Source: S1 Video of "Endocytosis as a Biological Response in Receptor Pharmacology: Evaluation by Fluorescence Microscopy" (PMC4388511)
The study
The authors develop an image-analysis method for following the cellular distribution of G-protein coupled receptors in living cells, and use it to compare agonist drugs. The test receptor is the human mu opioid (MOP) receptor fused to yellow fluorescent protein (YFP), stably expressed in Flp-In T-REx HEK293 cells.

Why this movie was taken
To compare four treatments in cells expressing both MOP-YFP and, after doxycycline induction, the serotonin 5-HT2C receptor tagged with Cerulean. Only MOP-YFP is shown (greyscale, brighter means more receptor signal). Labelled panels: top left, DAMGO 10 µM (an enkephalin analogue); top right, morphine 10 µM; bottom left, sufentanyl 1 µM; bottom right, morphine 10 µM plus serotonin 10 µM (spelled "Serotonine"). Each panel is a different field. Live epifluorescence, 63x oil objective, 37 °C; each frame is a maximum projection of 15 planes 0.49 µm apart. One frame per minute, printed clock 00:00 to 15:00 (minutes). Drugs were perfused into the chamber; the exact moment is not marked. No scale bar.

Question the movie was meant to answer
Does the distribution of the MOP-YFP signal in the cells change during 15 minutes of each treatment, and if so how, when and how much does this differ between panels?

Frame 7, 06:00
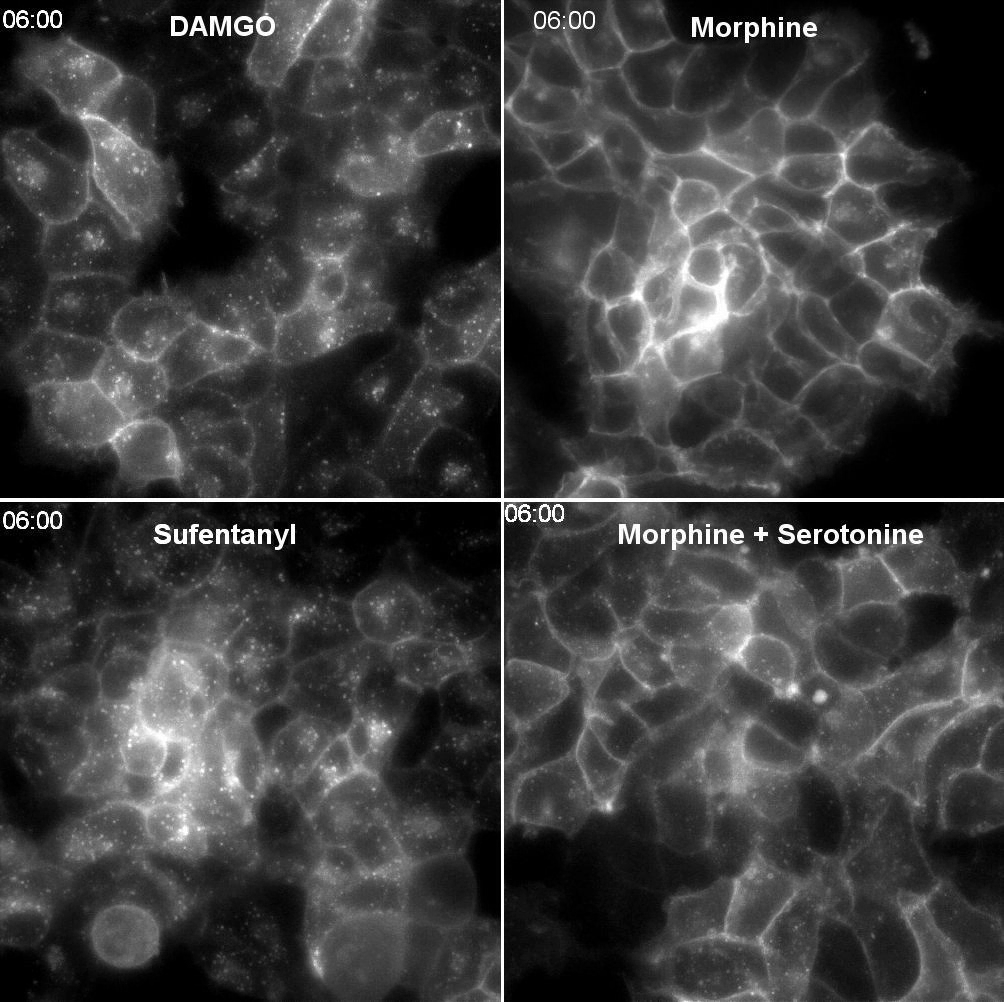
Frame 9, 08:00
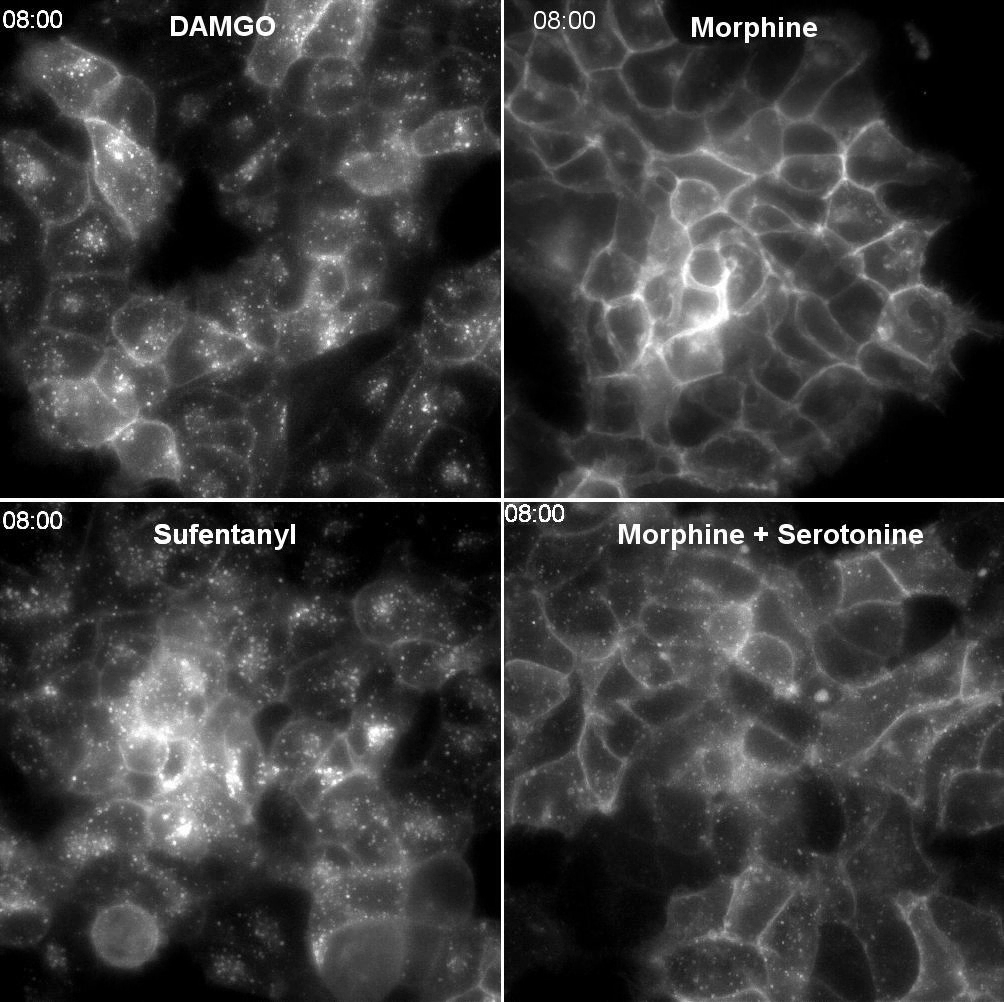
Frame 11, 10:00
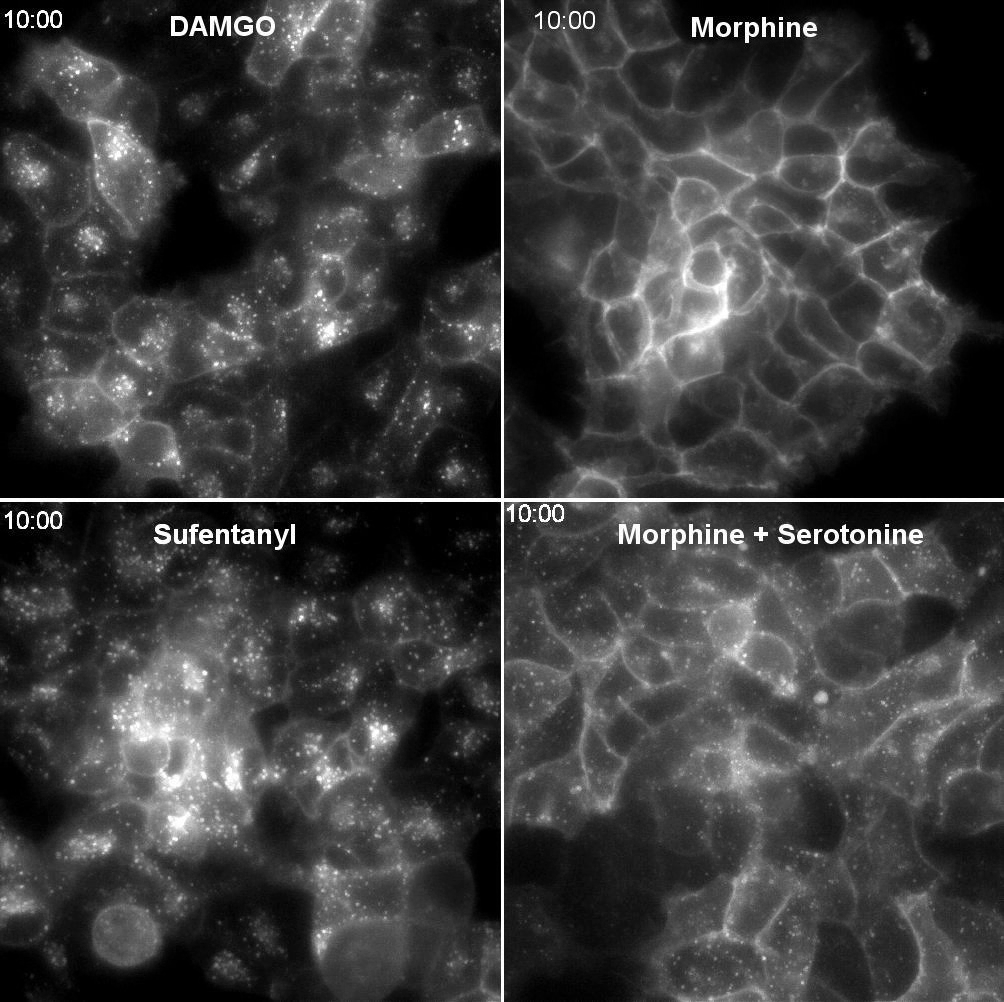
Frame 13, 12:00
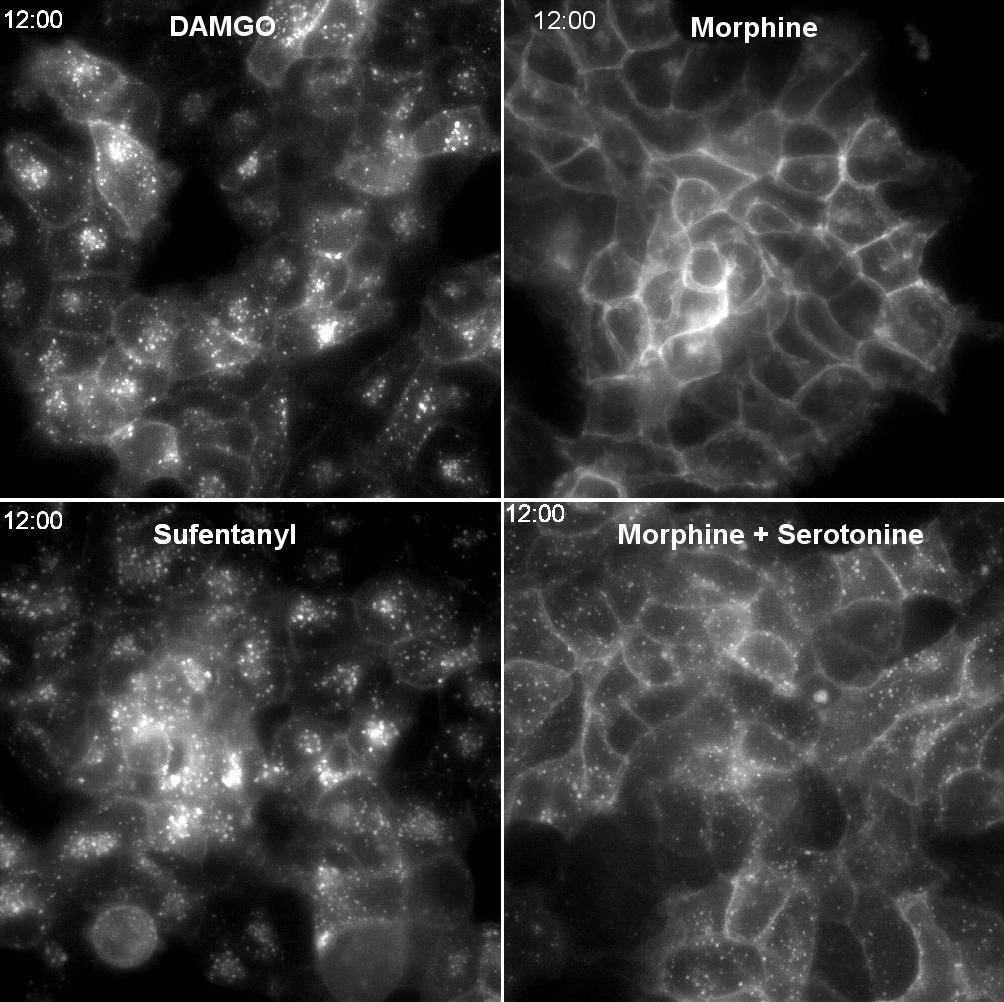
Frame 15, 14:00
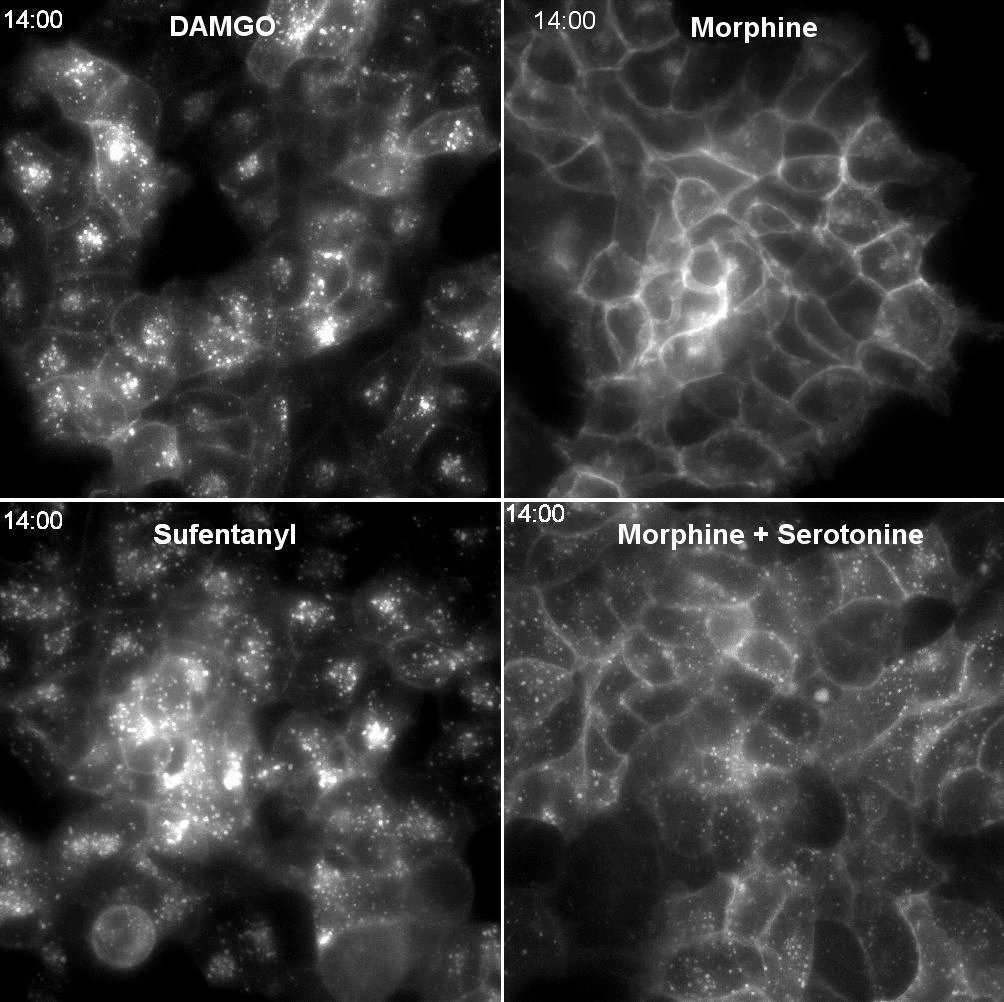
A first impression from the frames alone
Serotonin-assisted internalization levels off while much MOP is still at the surface. Puncta first rise at about 05:00 and stop rising in number by about 12:00, yet many borders remain clear. The strong-agonist fields reach their plateau with much fainter outlines. Running out of visible surface receptor therefore does not easily explain the stop here. Inference: the serotonin drive may be transient (5-HT2C desensitization, or a brief calcium/PKC pulse), only part of the MOP pool may become competent, or weak uptake may be balanced early by recycling. Bleaching and haze limit any estimate of the surface pool.

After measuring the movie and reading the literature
Weak opioid-receptor uptake levels off below maximum
When serotonin helps morphine pull opioid receptors into cells, the number of receptor-filled spots almost levels off by about 12 to 13 minutes while many cell outlines are still visible, but a lower dose of a strong opioid without serotonin gives nearly the same curve in the paper, so a failing serotonin signal is not needed to explain it.

The experiments that would decide why uptake slows were not done: no fresh drug at 12 minutes, no calcium or PKC signal, no surface label, no recycling block. The movie can only describe the slowing.

Morphine alone hardly moves the mu opioid receptor: 1 of 28 border-containing tiles gains spots. With serotonin 27 of 32 do, close to DAMGO (27 of 29) and sufentanyl (25 of 29). Spots appear at 05:00 and the fitted number reaches 95% of its plateau at 12.1 min, against 8.0 and 9.1 for the strong agonists.

"Stops" is too strong. Only the dim-inclusive count is flat late; brighter spots rise 7-15% per minute, summed strength 4%, and 20 of 32 tiles still gain over the last three frames. A brightness-normalised count is flat, which goes the other way.

Outlines do persist: 18 of 32 tiles keep a third or more of their border, against 7 and 6 of 29 for the strong agonists. They are also reduced: 31% of border length is left, against 58% with morphine alone. Bleaching and a brightness step at 09:00 make absolute pool sizes unsafe.

Is the remaining border surprising for this amount of uptake? At matched spot load, raw border left exceeds both strong-agonist fields in 0 of 24 settings; corrected by the morphine field's fading it does in 12 of 24. So there is no firm excess, and none is excluded.

The strongest argument is in the source paper. DAMGO at 1 uM, without serotonin, levels off near 14 vesicles per cell with half rise near 7-8 min (Fig 5A), much like morphine plus serotonin at 14.7 and 7.4 min. A weaker drive alone can therefore give a low, late plateau. I favour that, with a formation/recycling balance as inference (65%). A fading serotonin drive stays possible (20%): border strength levels after 12:00, and the bell-shaped serotonin curve is compatible.

The paper plots the plateau (Fig 4B) and pictures bright outlines at 30 min (Fig 2), but in the passages read does not connect them. Agonist-dependent plateau heights are published for HEK293A cells. What is left as new is a border measurement in one field per drug. A decisive test would add fresh serotonin or 10 uM DAMGO at 13 minutes with a pH-sensitive surface tag. Interest is low.

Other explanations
1. Fading serotonin drive (5-HT2C desensitization or a short calcium/PKC pulse), about 20%. For: border and dim-spot number level together; corrected border excess in 12 of 24 settings; bell-shaped serotonin dose curve, 100 nM giving more vesicles than 1 or 10 uM; in CHO 5-HT2C cells the ERK response to 1 uM 5-HT peaks at 5 min and is near baseline at 10, then partly returns. Against: 1 uM DAMGO levels off at the same height with no serotonin; 20 of 32 tiles still gain; the authors judged extent at 30 min apparently similar to DAMGO; they offer two other ideas for the bell shape. No readout of the drive here.
2. Only part of the MOP pool, or some cells, competent, about 10%. For: 5 of 32 tiles do not gain 3 spots; the round pair at upper right stays nearly spot-free; Cerulean brightness varies between cells in Fig 1. Against: 27 of 32 tiles gain spots and 16 of 32 have both spots and kept border. Cerulean is not in the movie, so a competent fraction cannot be tested.
3. Counting or display artefact as sole cause, about 5%. For: threshold dependence, offset step at 09:00, crowding (28% of spots within 8 px at the end). Against: the same detector counts more spots in the more crowded DAMGO and sufentanyl fields; the paper's own count flattens.
4. Exhausted surface receptor: disfavoured; 18 of 32 tiles keep a third or more of their border, and outlines are bright at 30 min.

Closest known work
Nearest: PMC4388511 (source, opened; figures): same lower plateau fitted, residual outlines pictured, submaximal DAMGO plateau plotted. Left as new: only the border measurement beside the count, and the matched-load comparison, from one field each.
PMC7567791 (passages read): all four MOR agonists plateau in HEK293A at 45-90 min, morphine Emax lowest; same partial maximum, no serotonin, slower.
PMC9708073 (passages read): MOR endocytosis and recycling together in axons, partial agonists drive less; neurons.
PMC6382827 (passages read): convallatoxin enhances morphine-induced MOR endocytosis; different helper.
PMC3380724 (passages read): transient 5-HT2C ERK peak in CHO cells; no opioid receptor.
The authors' earlier 5-HT2A paper (ref 4) was not returned by the search and not opened.

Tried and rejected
First border measure counted panel edges as ridges; replaced by the cropped one. Local-brightness normalisation gave a flat late number, which goes against continued gain. Crowding tested by nearest-neighbour distance. Gain fits exposed the 09:00 offset step; not corrected. Matched-stage comparison at one spot target was extended to 24 settings: raw result stable (0 of 24), morphine-corrected result split (12 of 24), so it cannot decide. Tiles are not cells, and one field per drug gives no replicate. Searches found no paper on the time limit of serotonin-assisted MOP uptake.

